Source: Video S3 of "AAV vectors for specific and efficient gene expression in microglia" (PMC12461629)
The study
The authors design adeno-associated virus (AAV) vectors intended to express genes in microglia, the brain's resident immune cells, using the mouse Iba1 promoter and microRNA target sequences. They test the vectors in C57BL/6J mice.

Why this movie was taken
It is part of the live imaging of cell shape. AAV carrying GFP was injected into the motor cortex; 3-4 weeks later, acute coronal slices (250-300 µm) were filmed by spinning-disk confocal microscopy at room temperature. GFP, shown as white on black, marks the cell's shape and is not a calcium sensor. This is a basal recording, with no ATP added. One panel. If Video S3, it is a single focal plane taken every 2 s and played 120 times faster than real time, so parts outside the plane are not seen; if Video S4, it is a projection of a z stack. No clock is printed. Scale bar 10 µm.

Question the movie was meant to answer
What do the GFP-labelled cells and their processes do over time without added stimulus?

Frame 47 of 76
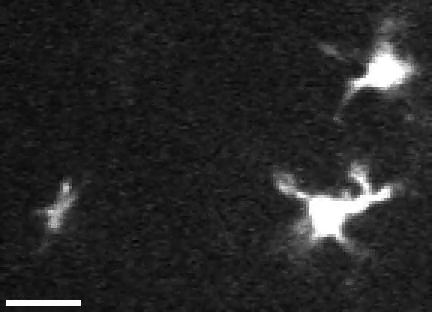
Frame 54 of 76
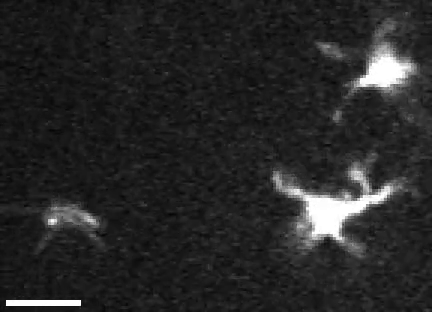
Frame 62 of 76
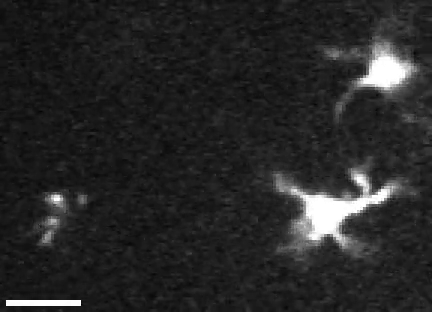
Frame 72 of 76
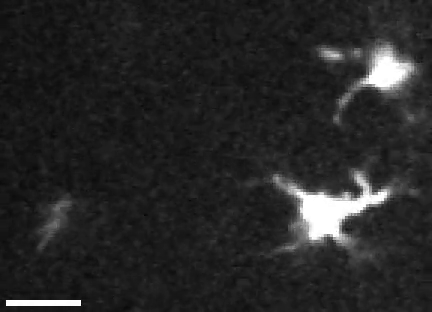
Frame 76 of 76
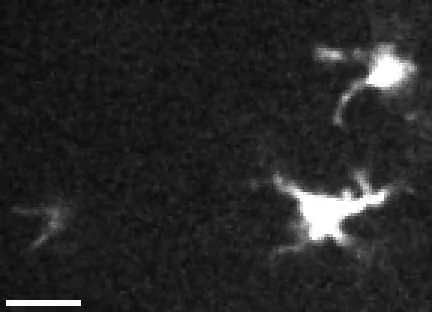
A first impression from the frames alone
A point-like GFP-rich spot holds one place while arms are built, swung and withdrawn around it. Seen: from about frame 48 a bright spot roughly 1 µm across sits at one site, and sampled frames through 71 show a local peak within about 1 µm of it. Over the same time the structure changes from strand to arch, paired knots, beads and back to strand. The spot lies about 2 µm from the centre of the compact body in frames 41-43, so it is not simply the old centre of mass. In some frames (63-65) a neighbouring bead is brighter, so it is not always the main peak. Inference: it may be an adhesion to a synapse, vessel or matrix, a branch running vertically through the focal plane, or a stationary compartment. A persistent anchor used as a pivot would be an unusual way for a microglial branch ending to sample its surroundings.

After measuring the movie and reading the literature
Still bright spot beside moving microglia branches
In one microglial branch ending, a bright spot about 1.4 µm wide stays in place for about 40 seconds while nearby branches move, but the branches do not turn about it and a moving bead then merges with or replaces it; why it stays still is untested.

Microglia constantly rebuild their branch endings. The question was whether one bright spot in such an ending anchors branches that swing about it. The tests that would show an anchor, a z stack of this cell and labels for synapse, vessel or adhesion, do not exist for this movie. The tests that could be run went against the pivot.

The field appears in Fig. S5A row 2, single focal plane, consistent with Video S3 at 2 s per frame.

The spot is not the point about which the arms turn. In frames 46-65 the arms' pooled directions converge 1.8-2.4 µm from it in 24 of 24 settings. The same code, given synthetic arms that do pivot on the spot, finds it to within 0.34 µm. Single frames are noisier: up to 4 of 20 converge within 1 µm of the spot, against 7-11 of 20 near the earlier body centre.

Nor is it demonstrably one spot to frame 71. From frame 60 a second bead on the stalk moves toward the site while the original dims from 172 to 103; from frame 66 one peak remains, settling 0.5 µm away. Merger or replacement fits as well as persistence.

What is seen is narrower. In 18 of 20 frames 46-65, about 40 s, a local peak stays within 0.6 µm of one site, SD 0.13 by 0.20 µm, typically 1.4 µm wide. In 4 of those 20 frames its surroundings are brighter than the peak. Over frames 46-76 the site is occupied in 26 of 31 frames, against at most 16 in random rotations; that null does not model a continuous body.

I first thought the spot had been hidden by the bright compact body. The pixels say otherwise: before frame 36 the site is mostly 8-40 above background, against 93-195 in frames 45-65. The spot therefore entered the focal plane or formed then. Entry of a still stalk segment beside the branching hub is my best reading, about 55%, because the stalk itself becomes visible just before. A newly formed swelling is the main rival, about 30%. Both are inference.

Still peaks near moving ends also occur in 3 of 3 other movies measured, by a loose criterion; pivoting was not tested there. The paper circles this structure as motile and reports no still spot in the text and figures checked. Tremblay and colleagues (PMC2970556) already show a stable ending beside a moving one in vivo. What is left is one 40-second example, of unknown cause.

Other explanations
1. A varicosity or GFP-filled compartment newly formed at about frame 46 and still for 40 s: about 30%. For: sudden rise at the site, compact shape, and a second similar bead. Against: no marker; entry into the plane is not excluded.

2. Adhesion to a synapse, vessel or matrix used as a pivot: about 4%. For: SD 0.13-0.20 µm while arms move. Against: convergence 1.8-2.4 µm away in 24 of 24 settings, with a control that finds a true pivot; replaced or merged at about frame 66; no target labelled. Adhesion without pivoting is not tested and falls inside rival 1 or the main reading.

3. Unrelated peaks crossing one place: about 8% for frames 46-65. Against: 26 of 31 against a null maximum of 16, though that null does not model a continuous body. For the link from frames 46-65 to 67-76, it is as plausible as persistence.

4. Drift, saturation or display artefact: about 3%. Drift 0.03 µm or less; the smoothed spot peak is below about 200 above a background of 29.

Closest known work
Nearest: PMC2970556 (Tremblay 2010; passages opened): in vivo, a process ending in a structurally stable phagocytic cup while another process moves and contacts spines; pixels classed stable or dynamic over 5-25 min. Same: still and moving parts side by side. Differs: two-photon in vivo, minutes, and the cup example is from a dark-adapted mouse. Left as new: only that, in one ending at 2 s sampling, a micron-sized spot stays still for 40 s and a moving bead then merges with or replaces it.
PMC4717304 (review; passages opened): still soma, processes moving at about 1.47 µm/min, bulbous endings. No still spot within an ending in the passages read.
PMC5783715 (Madry 2018; passages opened): continual extension and retraction in slices and in vivo. No anchor in the passages read.
PMC12772526, PMC7982483: seen in listings only, not opened.
Searches for anchors, pivots and stable hubs found nothing closer; a filopodia-surveillance paper searched by title was not returned.

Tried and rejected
Hidden by glare before frame 46: my own first explanation, rejected, the site was mostly 8-40 before frame 36. Pivot on the spot: rejected in 24 of 24 settings, with synthetic positive control. One continuous spot to frame 71: not shown, second bead. Drift: 0.03 µm or less. Chance occupancy: 26 of 31 against a null maximum of 16, with a null that ignores frame-to-frame continuity. Old centre of mass: about 2 µm away. Could not be run: z stack, synapse, vessel, lysosome or adhesion markers.

